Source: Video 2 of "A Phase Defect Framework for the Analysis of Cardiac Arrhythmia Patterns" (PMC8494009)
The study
The authors compare two ways of describing electrical patterns in arrhythmia, phase singularities (PSs, points around which all phases are present) and phase defect lines (PDLs, lines across which phase changes abruptly), in simulations and in isolated Langendorff-perfused rabbit hearts (n = 6).

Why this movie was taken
It is one of the processed optical mapping recordings of ventricular tachycardia; which of the six hearts is not stated. Two cameras view the ventricular epicardium from two sides (left and right columns; which side is which is not labelled). Contraction was suppressed with an uncoupler. Top row: normalized fluorescence signal as transmembrane voltage (dark blue 0, yellow 1). Bottom row: activation phase from the Hilbert transform, cyclic colours from 0 to 2π (blue at both ends). Overlays: grey, wave front (voltage rising through 0.5); black, PDL; + and −, counterclockwise and clockwise PS. Recorded at 1,000 frames per second; the printed clock runs from 501 to 601 ms. No scale bar.

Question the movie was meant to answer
How does activation travel over the two surfaces during tachycardia, and where and for how long are PSs and PDLs detected?

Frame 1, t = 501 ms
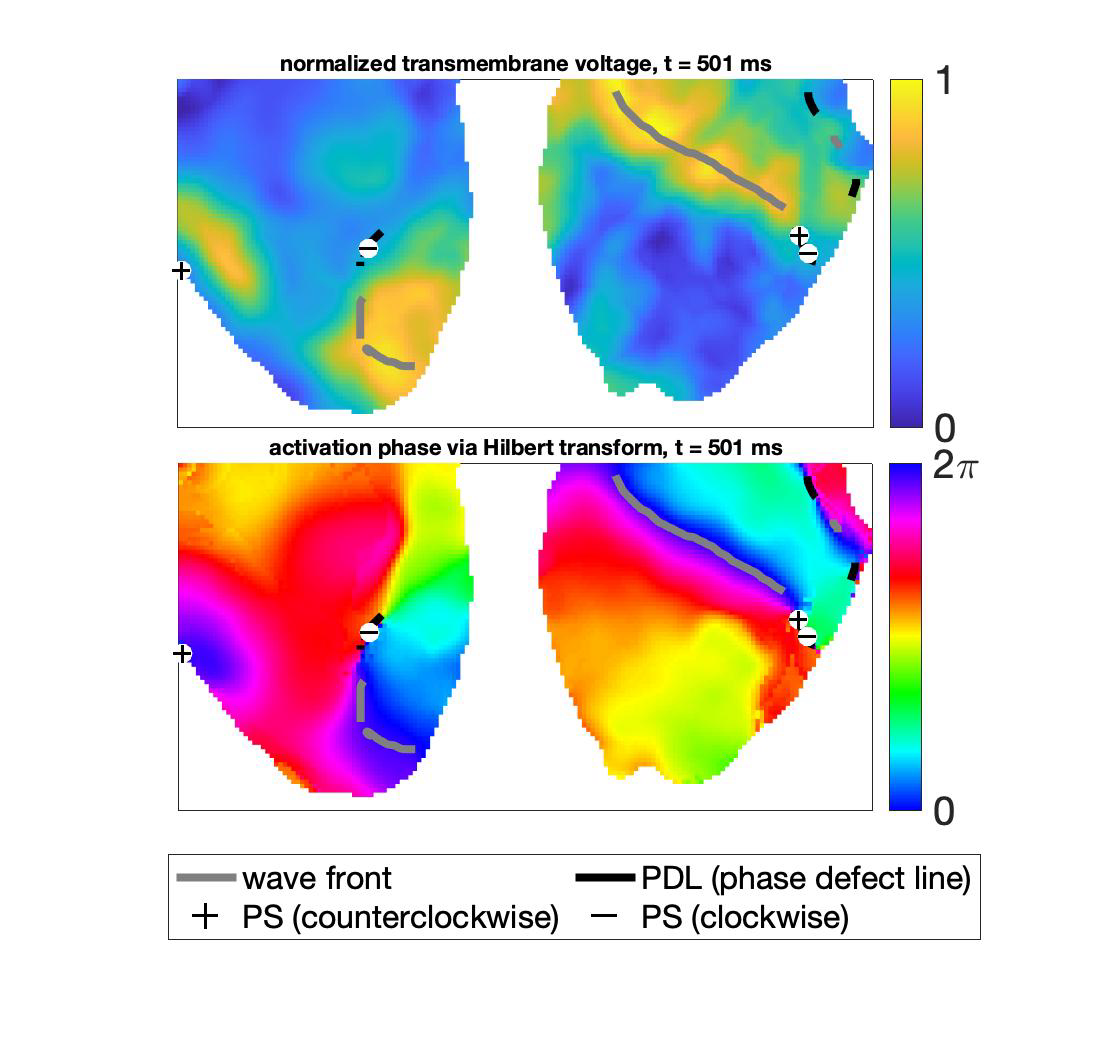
These are the ventricles of an isolated, perfused rabbit heart, seen from two sides with the apex pointing down. Normally Purkinje fibres excite the ventricles almost together; sodium current fires each myocyte, gap junctions pass the impulse on, and refractoriness keeps it from turning back. In tachycardia, a wave can keep re-entering tissue that has recovered. The recording asks how activation travels here, and whether its pivots are better described as points (PSs) or as lines of abrupt phase change (PDLs), which may mark conduction block.

At 501 ms the ventricles are far from synchronous. In one view, a long front crosses obliquely near the base; freshly excited tissue lies on its basal side and low-voltage, later-phase tissue on its apical side, so it should advance toward the apex. In the other view, a front near the apex bounds a depolarized flank. Phase winds clockwise around a PS on a short PDL just above it, where recently activated cells abut cells late in their cycle. This suggests re-entry around a line of block, but one instant cannot show a completed circuit. The close +/− pair in the first view may be a small block line or a detection artefact, and markers at the tissue edge are less certain.

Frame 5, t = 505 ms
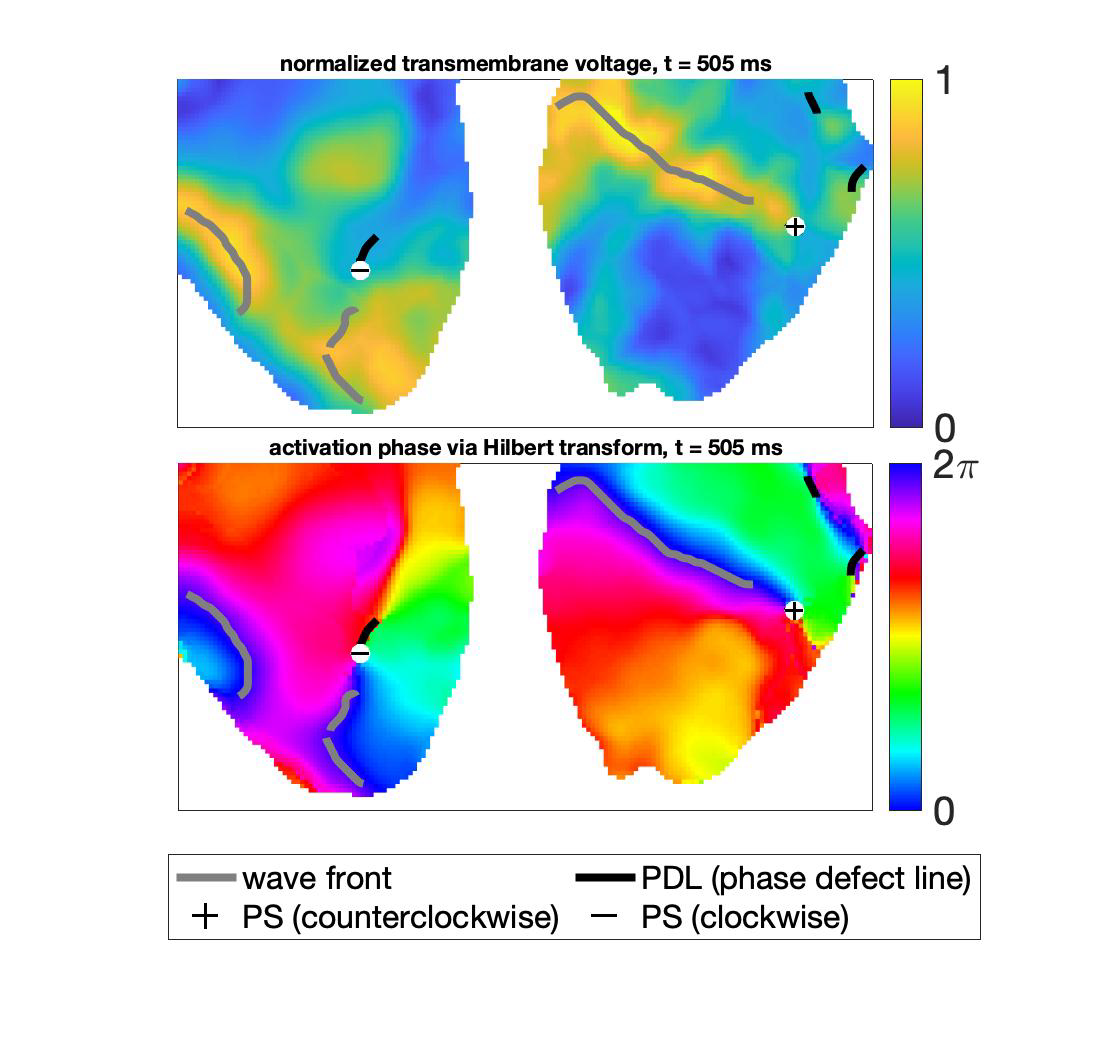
In the first-described view's counterpart, where the clockwise PS sits, the myocardium is now being excited from two sides: a front has emerged from the flank edge and heads inward, while the apical front crosses toward it. The cells between them are depolarizing, so the waves will probably collide, each meeting refractory tissue. The apical front's course fits clockwise turning around the PS, which persists with its PDL and slips slightly apexward. Persistent block there is plausible, although no circuit has closed. Nearer the base, an isolated patch depolarizes without a drawn front, perhaps as excitation reaches the surface from deeper muscle.

In the other view, the basal front creeps apexward and spreads to the flank, while cells behind it repolarize. The drawn line lies near the voltage crest, so the upstroke probably leads it. The clockwise partner vanished within 1 ms but the counterclockwise PS remains at the front's end, making pure artefact less likely. Its PDL appeared only briefly.

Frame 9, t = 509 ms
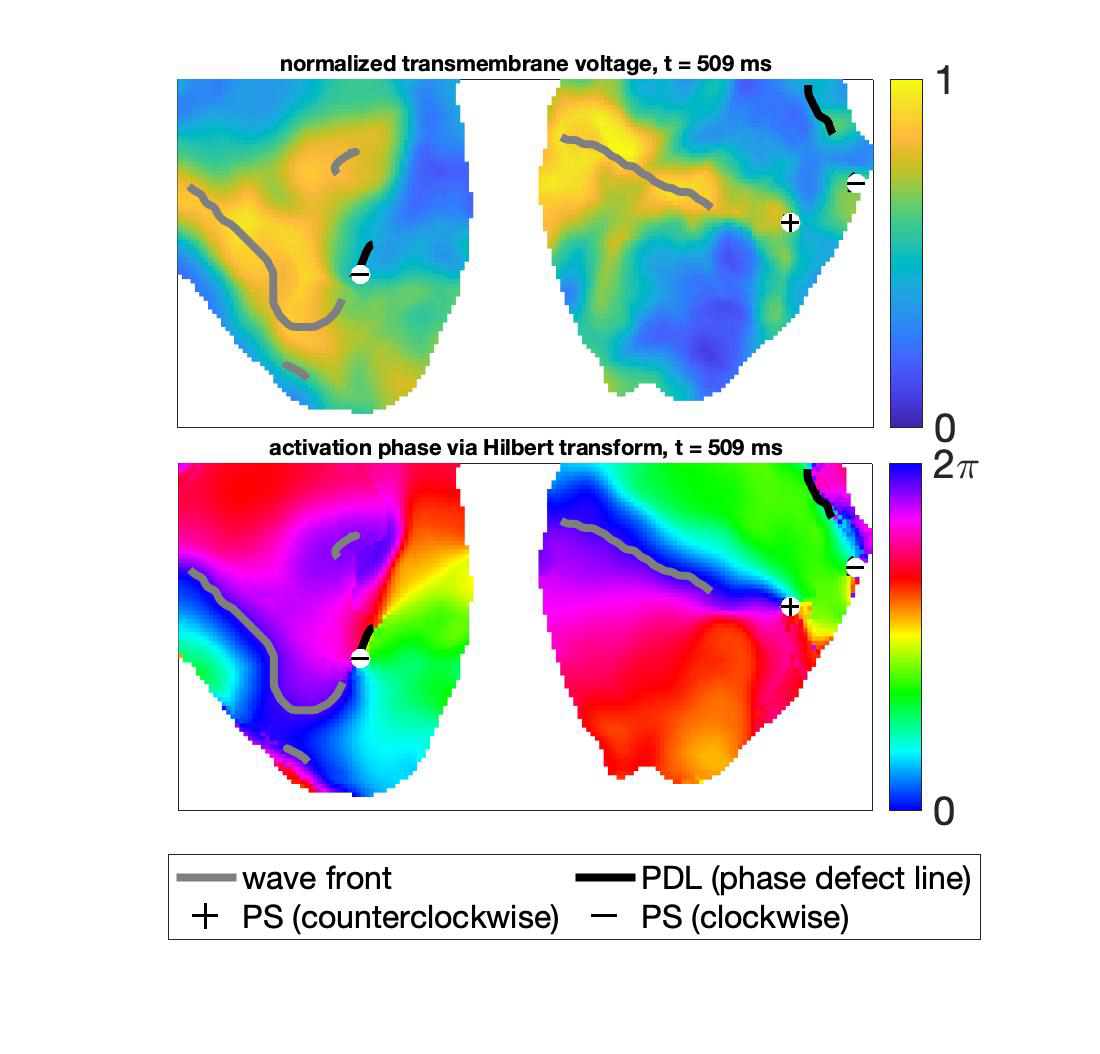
The two waves have now met in the view with the clockwise PS. The flank and apical fronts joined at about 508 ms near the apical flank, and only a short remnant is left beyond the junction. There, each wave probably ran into the other's refractory wake and died out. The surviving fronts form one cup that opens basalward around tissue still nearing activation, while apical myocytes behind it begin to repolarize. The cup's inner end still meets the PS and has swung clockwise about it, strengthening the case for a pivot, though no circuit has closed.

The PDL has shortened slightly, but a steep phase step continues basalward beyond it, so slow or blocked conduction may extend further than the line drawn. The basal patch has depolarized further and gained its own front fragment, consistent with, but not proving, breakthrough from deeper muscle.

In the other view, the basal front advances slowly apexward and the counterclockwise PS stays nearly fixed. A clockwise PS persists at the tissue edge, where detection is less certain.

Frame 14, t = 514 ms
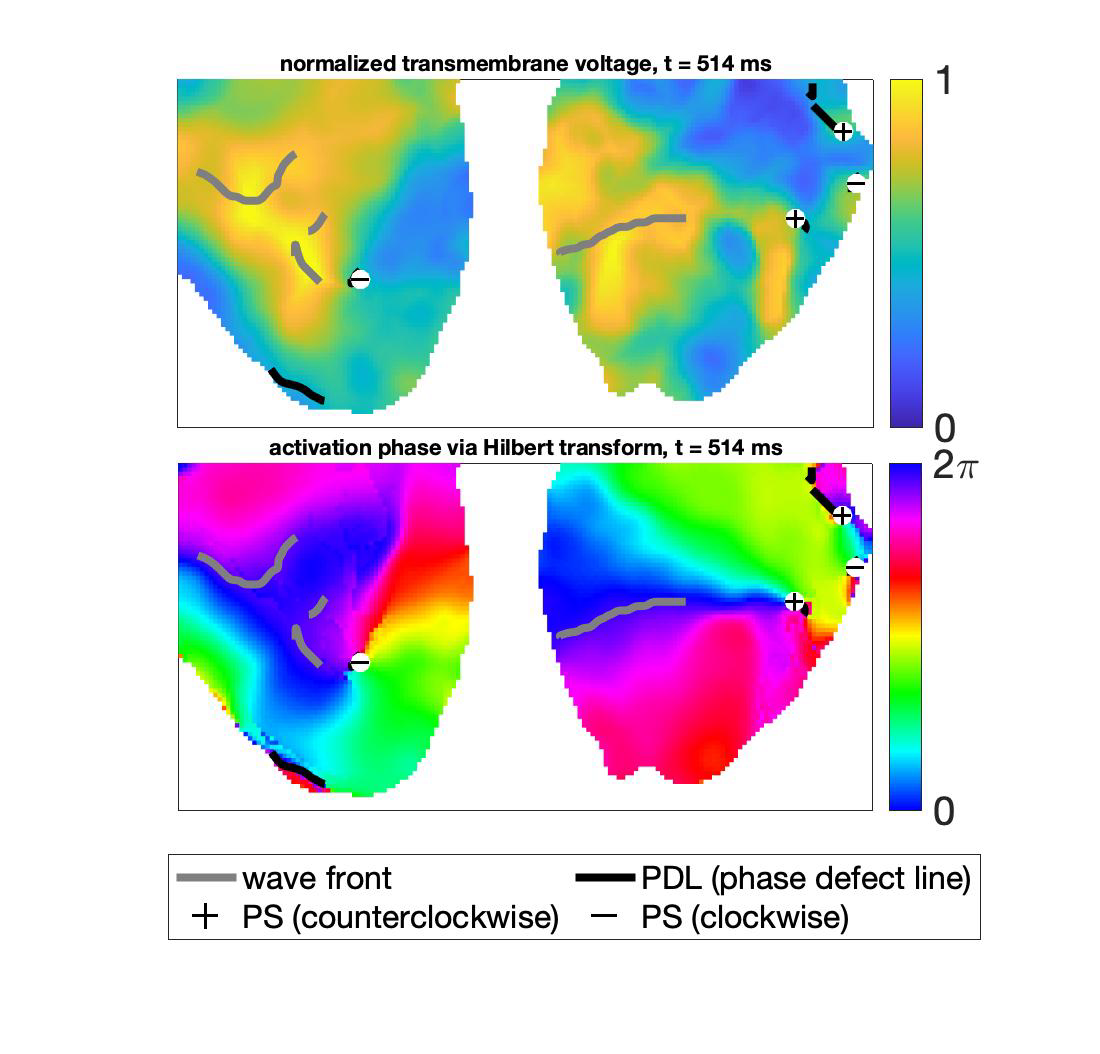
In the view with the clockwise PS, the basal patch has acted as a second source of activation. Its front widened from a short arc into a C and fused with the cup-shaped wave at about 513 ms. This outward spread strengthens the case for breakthrough from deeper muscle. The merged wave now moves basalward as a V, while a small pocket beside the PS finishes activating. The gap of the C faced the far flank, where no front was drawn and cells stay at low voltage across the steep phase step, so conduction there is probably blocked or very slow, although the drawn PDL has shrunk almost to nothing. The remaining front still swings clockwise around the nearly fixed PS. A new PDL at the apical edge is less certain.

In the other view, the front pivots counterclockwise: its flank end sweeps apexward while the end nearest the PS barely moves. Strips of muscle ahead of the line are already depolarized, perhaps by faster conduction along fibres or by deeper layers.

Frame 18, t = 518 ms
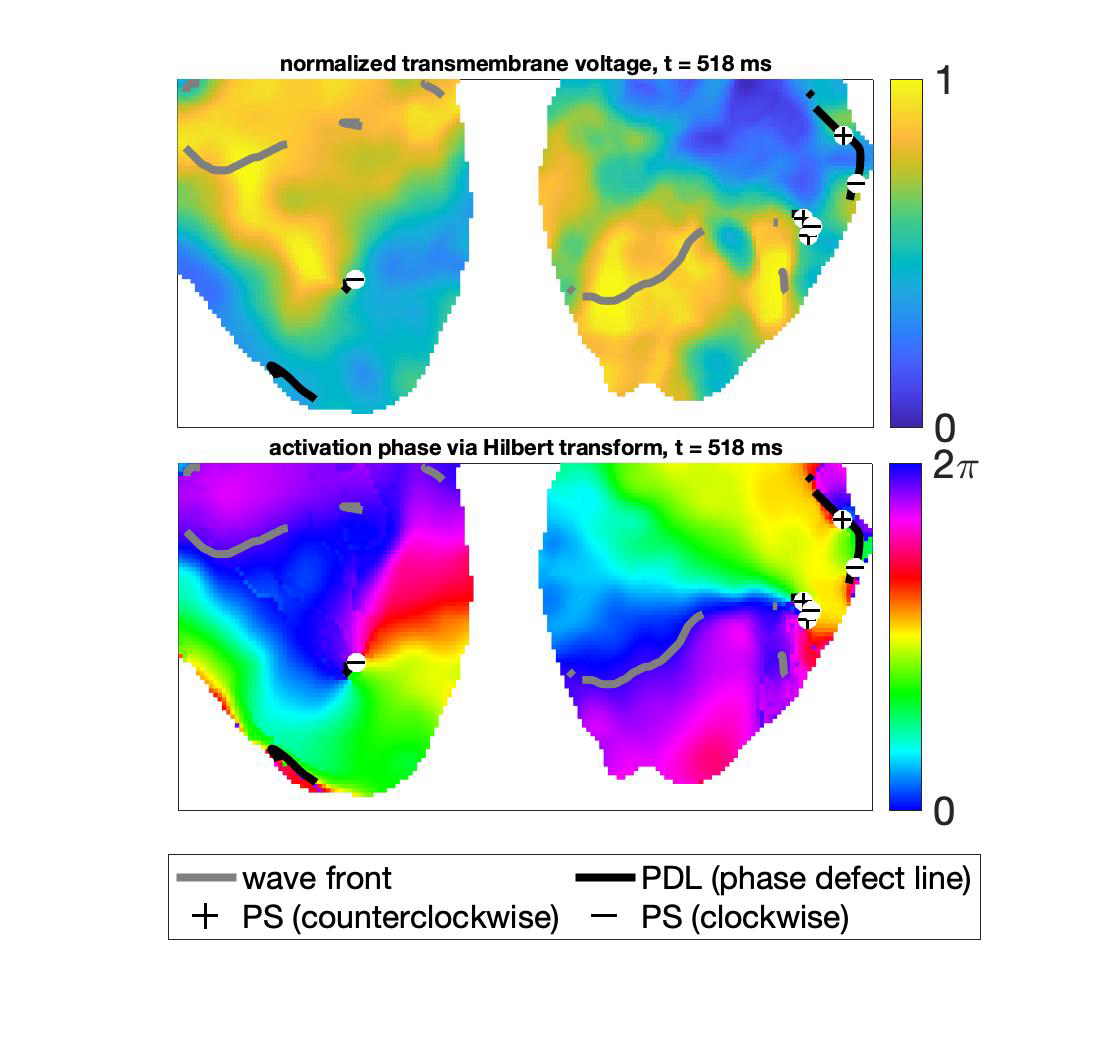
In the view with the clockwise PS, excitation is now getting around the basal end of the suspected block. The pocket beside the PS finished activating, its last front shrinking away by 518 ms. Muscle at the base of the far flank has depolarized, and short front fragments have appeared there, while the rest of that flank stays at low voltage but moves later in phase. A route over the base and down the flank would continue the clockwise turn, though separate basal breakthroughs are possible. At the apical edge, PSs flashed on and off within about 2 ms while the PDL persisted, so they probably do not mark separate rotors.

In the other view, the front's flank end sweeps apexward faster than its inner end, as apical cells depolarize and basal flank cells repolarize. The pivot PS gained an extra +/− pair at 518 ms, leaving the net rotation unchanged; irregular conduction or noise could cause this. A PDL now joins the opposite-handed edge PSs.

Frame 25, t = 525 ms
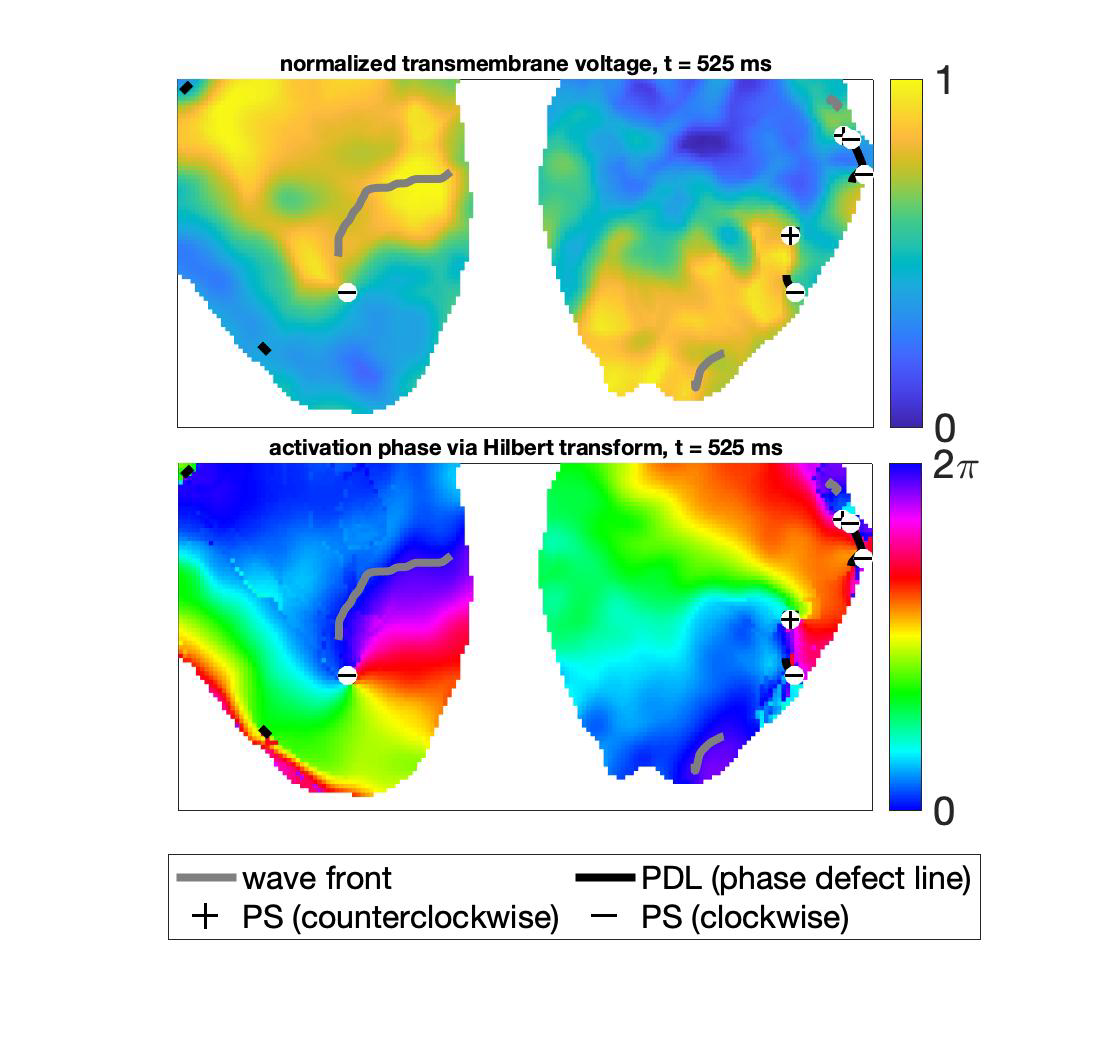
In the view with the clockwise PS, excitation has rounded the base and is travelling down the far flank, as the earlier note proposed. The basal front closed into a shrinking loop that vanished, while the fragments on the far flank gave way by 523 ms to one front moving apexward. Its inner end reaches toward the PS. The steep phase step has eased basally, so that stretch probably recovered and conducted. Clockwise rotation is now better supported, but the flank's apical part is still at low voltage, so the circuit is not closed. The PDL was drawn without a PS at 520 ms and the PS without a PDL at 525 ms, although the pivot barely moved.

In the other view, the front joined the flank fragment in an arch at 521 ms, then collapsed to a short apical remnant, so muscle there was activated from two sides. A steep phase step, with a clockwise PS and short PDL, now borders late-phase cells at the flank edge, possibly marking block.

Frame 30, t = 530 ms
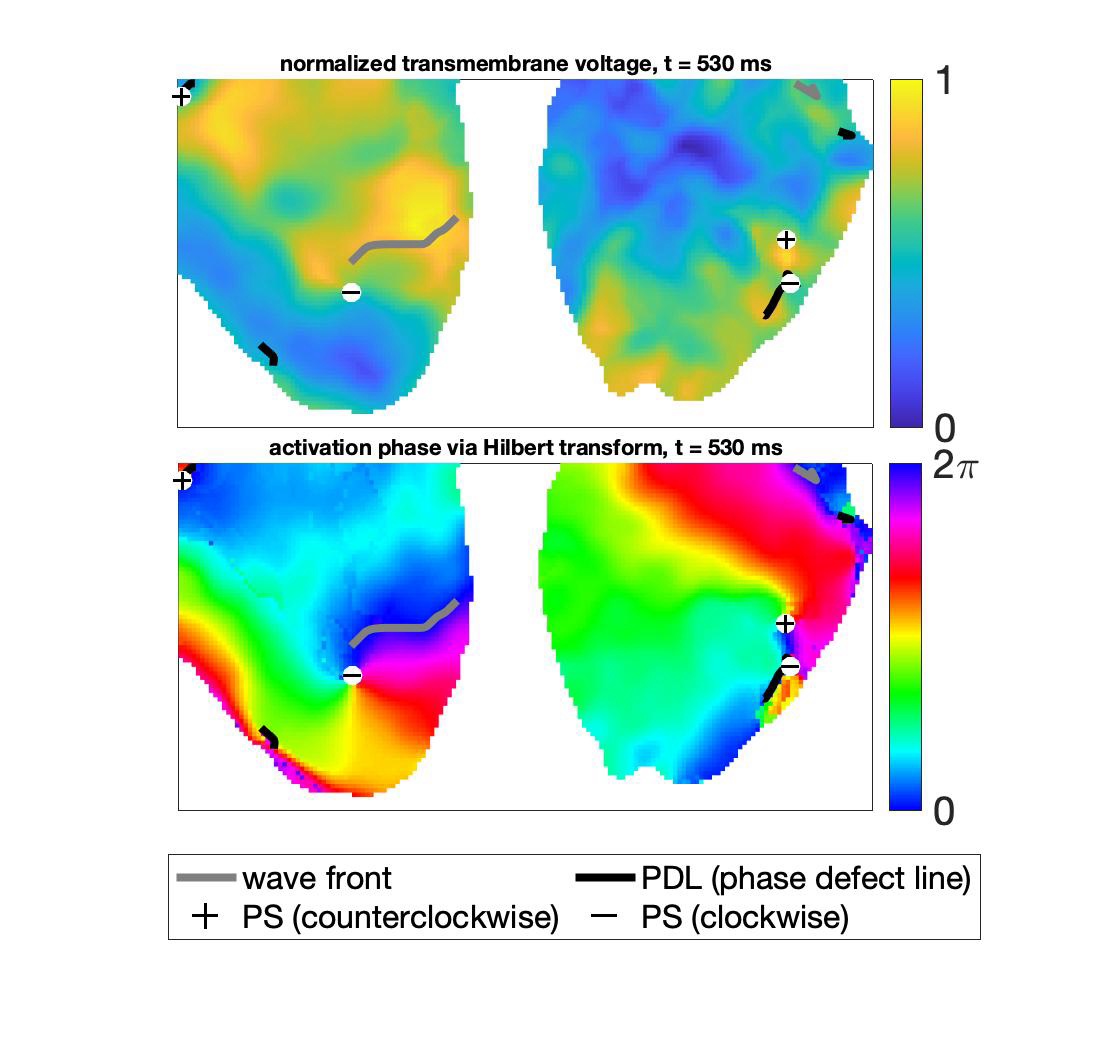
In the view with the clockwise pivot, excitation keeps descending the far flank into muscle that has had time to recover. The front's flank end advances apexward while its inner end stays near the almost stationary PS, so the wave swings clockwise as one arm. Basal cells behind it begin to repolarize, and low-voltage apical cells ahead move later in phase, the order expected if the circuit closes at the apex; it has not yet. No PDL is drawn at this pivot, and phase fans smoothly around it. The earlier block therefore looks transient, probably lifting as cells regained excitability.

In the other view, the last apical front vanished by 527 ms and the apical half is repolarizing. Basal cells approach their next activation, with a front fragment already at the basal flank. Farther down that flank, the PDL lengthens apexward from the clockwise PS, separating repolarizing cells from later-phase edge cells. The boundary may mark block, but lies close to the less certain edge. The edge PSs near the base disappeared, though PDL fragments outlasted them.

